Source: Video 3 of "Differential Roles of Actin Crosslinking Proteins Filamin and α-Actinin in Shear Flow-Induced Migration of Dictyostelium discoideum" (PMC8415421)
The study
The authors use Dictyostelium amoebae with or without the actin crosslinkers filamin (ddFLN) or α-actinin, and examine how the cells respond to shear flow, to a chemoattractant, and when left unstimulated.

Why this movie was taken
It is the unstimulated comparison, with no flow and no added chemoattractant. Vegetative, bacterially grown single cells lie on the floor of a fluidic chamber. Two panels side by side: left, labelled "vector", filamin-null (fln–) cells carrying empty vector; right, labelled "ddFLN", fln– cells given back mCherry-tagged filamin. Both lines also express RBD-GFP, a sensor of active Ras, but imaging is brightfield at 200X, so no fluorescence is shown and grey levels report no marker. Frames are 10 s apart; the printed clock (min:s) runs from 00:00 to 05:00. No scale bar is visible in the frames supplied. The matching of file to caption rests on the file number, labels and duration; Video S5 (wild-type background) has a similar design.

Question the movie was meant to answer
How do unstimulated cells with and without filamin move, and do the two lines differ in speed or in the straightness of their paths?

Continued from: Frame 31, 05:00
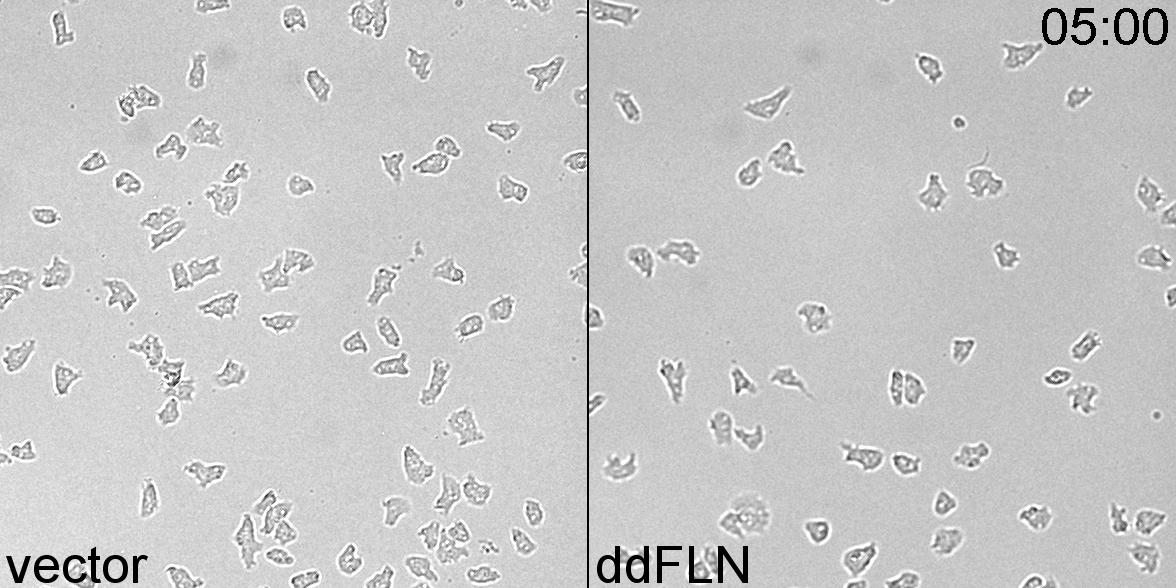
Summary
Dictyostelium crawls by assembling actin at pseudopods while myosin II tension, passed through a crosslinked cortex, probably pulls in surplus ones. Movement therefore depends on one front outlasting its rivals. At 00:00 both lines were already attached and irregular, with no common orientation. From 00:40 to 01:40 cells of both lines repeatedly extended, forked and withdrew protrusions, often within 10–30 s, while most bodies stayed nearly in place. Around 02:10–02:50 some cells drew in their points and elongated as others lost their single axis. A two-horned filamin-null cell stayed put until 03:30, then lost one horn by 04:10. Another null cell advanced about a body length by 04:50 despite a changing front. Many contacts formed and broke, but two rescued cells that met at about 01:20 were still pressed together at 05:00. Both populations were then still remodelling without shared drift. Filamin is thus not essential for protrusion, retraction or local wandering, so other crosslinkers, possibly including α-actinin, may suffice here. Rescued cells nevertheless travelled somewhat farther.

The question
The movie answers this partly. Both lines wander without a common direction and change fronts often. Among cells that could be followed separately, rescued cells moved at about 0.3 body lengths per minute and filamin-null cells at about 0.2. Over the whole five minutes, 20 rescued cells ended a median of 1.2 body lengths from their start and 15 null cells 0.7. The gap was clearest in the first 40 s, built up mainly before 03:00, and was small afterwards. Straightness over two-minute stretches was about the same. The speed difference is suggestive, not established: it depends somewhat on how outlines are drawn, the spread is wide, and there is one field per line. It persists among cells well away from neighbours, so contact alone does not obviously explain it, although the null field is more crowded. No scale bar gives absolute speed, and brightfield cannot confirm filamin expression in each rescued cell. Tracking isolated cells across replicates would settle it.

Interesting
1. Some cells of both lines reshape continuously but stay at one spot from 00:00 to 05:00. Protrusion may be poorly coupled to traction, or successive fronts may cancel out. I am confident of the behaviour, not of the cause. Track cells while imaging F-actin, active Ras and traction forces.

2. A filamin-null cell leaves a narrow strip on the floor as it reels in a thin tail, separating at about 02:00–02:10; the strip is still there at 05:00. Poor rear detachment could cause this; neutrophils lacking filamin-A retract their rear poorly and crawl more slowly (PMC3808352). Confidence is good for the event and low for a filamin link, since it is one case and Dictyostelium with normal filamin may shed material too. Count remnants in both lines at equal density, using membrane and actin markers.

3. A thin thread projects from one rescued cell from 00:00, shows more of its length over time, and by 04:10 lies beside the cell with both ends free. It could be a foreign filament, such as a long bacterium, that the cell failed to engulf, or a severed membrane fibre. Its release is clear, its identity is not. Membrane, actin and bacterial DNA labels would tell these apart.

